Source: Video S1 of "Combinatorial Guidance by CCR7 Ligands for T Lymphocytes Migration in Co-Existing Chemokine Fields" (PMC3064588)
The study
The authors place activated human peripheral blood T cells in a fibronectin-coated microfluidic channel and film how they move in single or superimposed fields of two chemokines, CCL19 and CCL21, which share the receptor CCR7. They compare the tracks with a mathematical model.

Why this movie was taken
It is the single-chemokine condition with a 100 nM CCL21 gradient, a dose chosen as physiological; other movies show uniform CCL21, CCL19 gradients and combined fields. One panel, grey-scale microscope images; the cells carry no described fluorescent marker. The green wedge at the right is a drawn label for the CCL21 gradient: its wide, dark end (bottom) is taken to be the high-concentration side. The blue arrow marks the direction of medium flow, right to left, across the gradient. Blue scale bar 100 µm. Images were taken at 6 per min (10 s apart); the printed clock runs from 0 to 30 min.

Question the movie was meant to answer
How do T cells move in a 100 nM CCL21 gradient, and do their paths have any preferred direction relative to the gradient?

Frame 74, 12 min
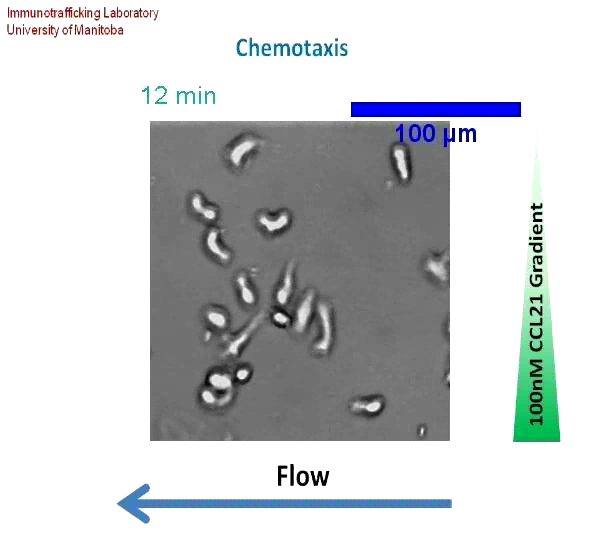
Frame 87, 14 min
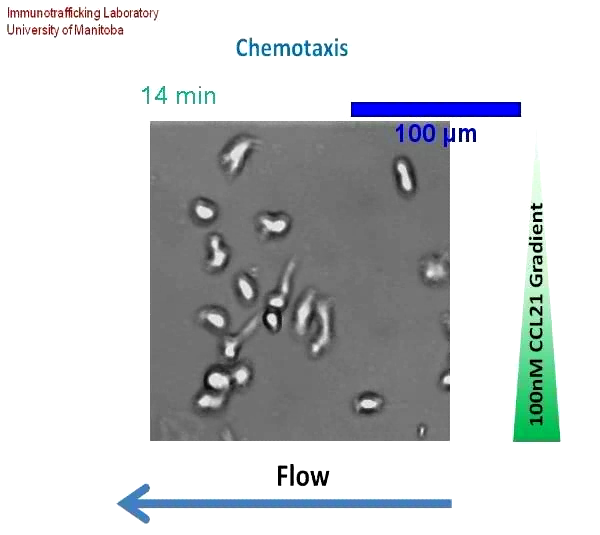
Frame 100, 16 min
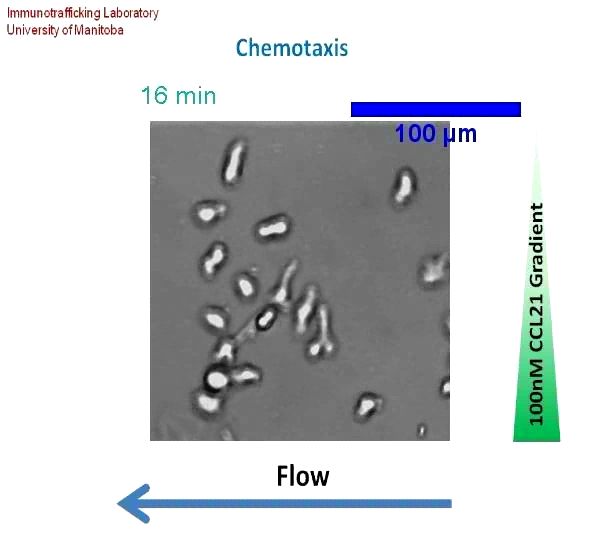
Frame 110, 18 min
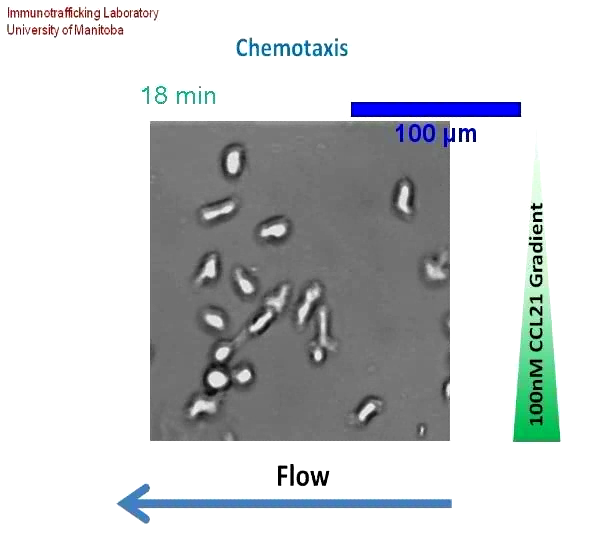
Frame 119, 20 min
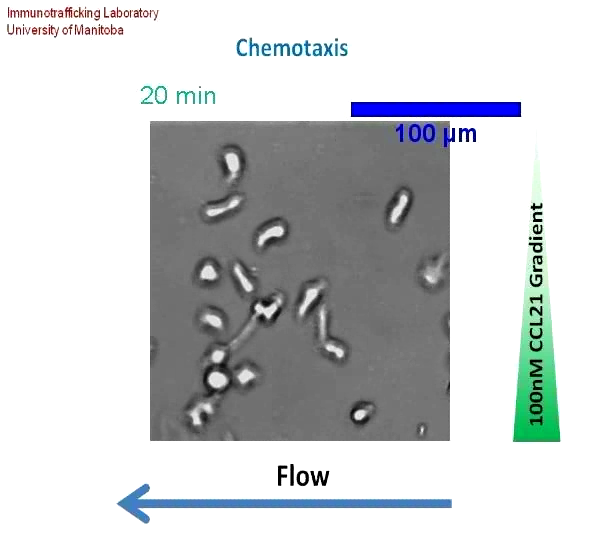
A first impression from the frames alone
Head-to-rear contact is followed by rounding, then a lasting switch from up-gradient to upstream crawling. The small elongated cell climbs the gradient until its front meets its neighbour's rear (about 12 min). It rounds up (14-15 min), pushes a new front against the flow (16-18 min), and crawls upstream for the remaining 12 min or so, roughly 40 µm by eye, giving back a little gradient position. The cell it touched keeps heading toward the source. This order resembles contact inhibition of locomotion, but the new course persists long after the cells separate, so contact may have released a second, flow-directed mode. In other work, upstream crawling of T cells is linked mainly to LFA-1 on ICAM-1, and is not expected on plain fibronectin. Another cell also enters against the flow near 28 min. Chance turning is the main rival.

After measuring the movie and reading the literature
One T cell turns upstream after a touch
One T cell (1 of 1 examined closely) met the cell ahead, rounded up and then crawled about 40 µm against a very slow flow, but small comparisons across the movies do not show that touching causes such turns or that these cells prefer to go upstream.

The decisive tests cannot be run on these files: no movie has the flow stopped or reversed, or an integrin blocked. The cause is therefore untested. What is seen is one cell pair.

The event is real. A small T cell climbed the gradient at 4 µm/min until its halo met the rear of the cell ahead; bright cores came within 6.7 µm. It slowed to 1 µm/min, rounded up, formed an upstream front at frame 98 and ran 41 µm upstream in 13.5 min, losing 11.5 µm of gradient position. The neighbour kept its net course but also paused. The order is less clean than first written: the front began to bend upstream at frames 65-68, before the halos met, and one frame after a suspended cell lay against its flank.

Contact does not clearly change turning. After 31 contacts and 37 no-contact times, the median turn was 44° and 39°, and the later course was upstream in 6/31 and 6/37. Some counts lean toward contact: a turn over 60° ending upstream occurred in 4/31 against 1/37 (p = 0.17), and an earlier version of the test leaned the same way. Only the original went on at least 20 µm upstream in the next 10 min. The largest such run had no contact. These data are mostly from S5, controls come only from S1, S2 and S5, and the contact list has errors. A moderate effect could be missed.

An upstream mode finds little support. Long straight runs were 10 upstream, 11 image-down, 12 downstream and 16 image-up among 299 track fragments in six movies, although S1 itself had two upstream and none downstream. One of those two ran its first 31 µm with open space ahead. Using the stated flow and height and an assumed width, wall shear is about 4-7 per s, far below the 100-800 per s used on ICAM-1; this channel carried fibronectin.

I judge an ordinary repolarisation and persistent run most likely, with contact inhibition in this one pair as the main alternative. The paper draws this cell's path in the closing plot of the video; Figs 1, 2 and 6 and the passages read do not treat contact or upstream crawling. What remains new is one uncontrolled example.

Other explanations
1. True contact inhibition of locomotion in this pair, direction by chance: about 0.2. For: stop, rounding, new front away from the neighbour; 4/31 vs 1/37 lean. Against: no significant difference in any contact measure; bend began before the meeting. Underpowered, not excluded.
2. Disturbance by the suspended cell at fr 64: about 0.08. For: the upstream bend starts in the next frame. Against: one coincidence; rounding came 3 min later; no test of other such bumps.
3. Contact releases a flow-directed upstream mode: about 0.04. For: 13.5 min of persistence; 2 upstream vs 0 downstream strict runs in S1. Against: no pooled upstream excess (10 upstream vs 12 downstream of 299 fragments); mean x of movers is downstream in sign in all six movies, clearly in S3, S4 and S5, within error in S2 and S6 and weak in S1 (-8.0 +/- 5.0 µm). From 0.2 µL/min and 100 µm height and an assumed 300-500 µm width, wall shear is 4-7 per s; upstream work used 100 or 800 per s on ICAM-1. Width not found, so this is an estimate.
4. Drift or passive push: <0.01 (movement is against flow, not shared).
5. Local chemokine distortion by neighbours: about 0.03, untested.

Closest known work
PMC3064588 (opened in part): same cell and path plotted; contact and turn not discussed in the passages read.
PMC10651737 (opened at passages), nearest for the flow reading: T cells migrate upstream on ICAM-1 through LFA-1, with VLA-4 needed for memory of direction after flow stops. Same: persistent upstream crawling. Differs: ICAM-1, high shear (800 per s in an example), population effect.
PMC6527389 (opened at passages): CD4 T cells upstream on ICAM-1, downstream on VCAM-1, at 100 per s. Differs in ligand and in roughly 15-25 times our estimated shear.
PMC4398973 (abstract only): staged collision response of Drosophila hemocytes. Same order of events; different cell type, reproducible there.
What is left as new: one uncontrolled example of a turn after contact in an activated T cell in a CCL21 gradient. My limited title-and-abstract searches found no T-cell contact-inhibition study on fibronectin.

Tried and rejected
The first contact test missed cell A because its core splits at fr 76-78 and the track broke. It failed its positive control, so it was rerun with stitched tracks, which recover A at fr 70, 86°; its numbers are still reported.
I had suspected the cell 0 contact at fr 62 in S1 to be a label artefact; the image shows a real passing round cell, so it is a brief brush, not a collision with a crawling cell.
A shared slow-down of all cells at fr 84-98 was tested: other cells do not slow together.
Only thumbnails of 24 of 31 moving contacts were viewed; they were not scored blind.

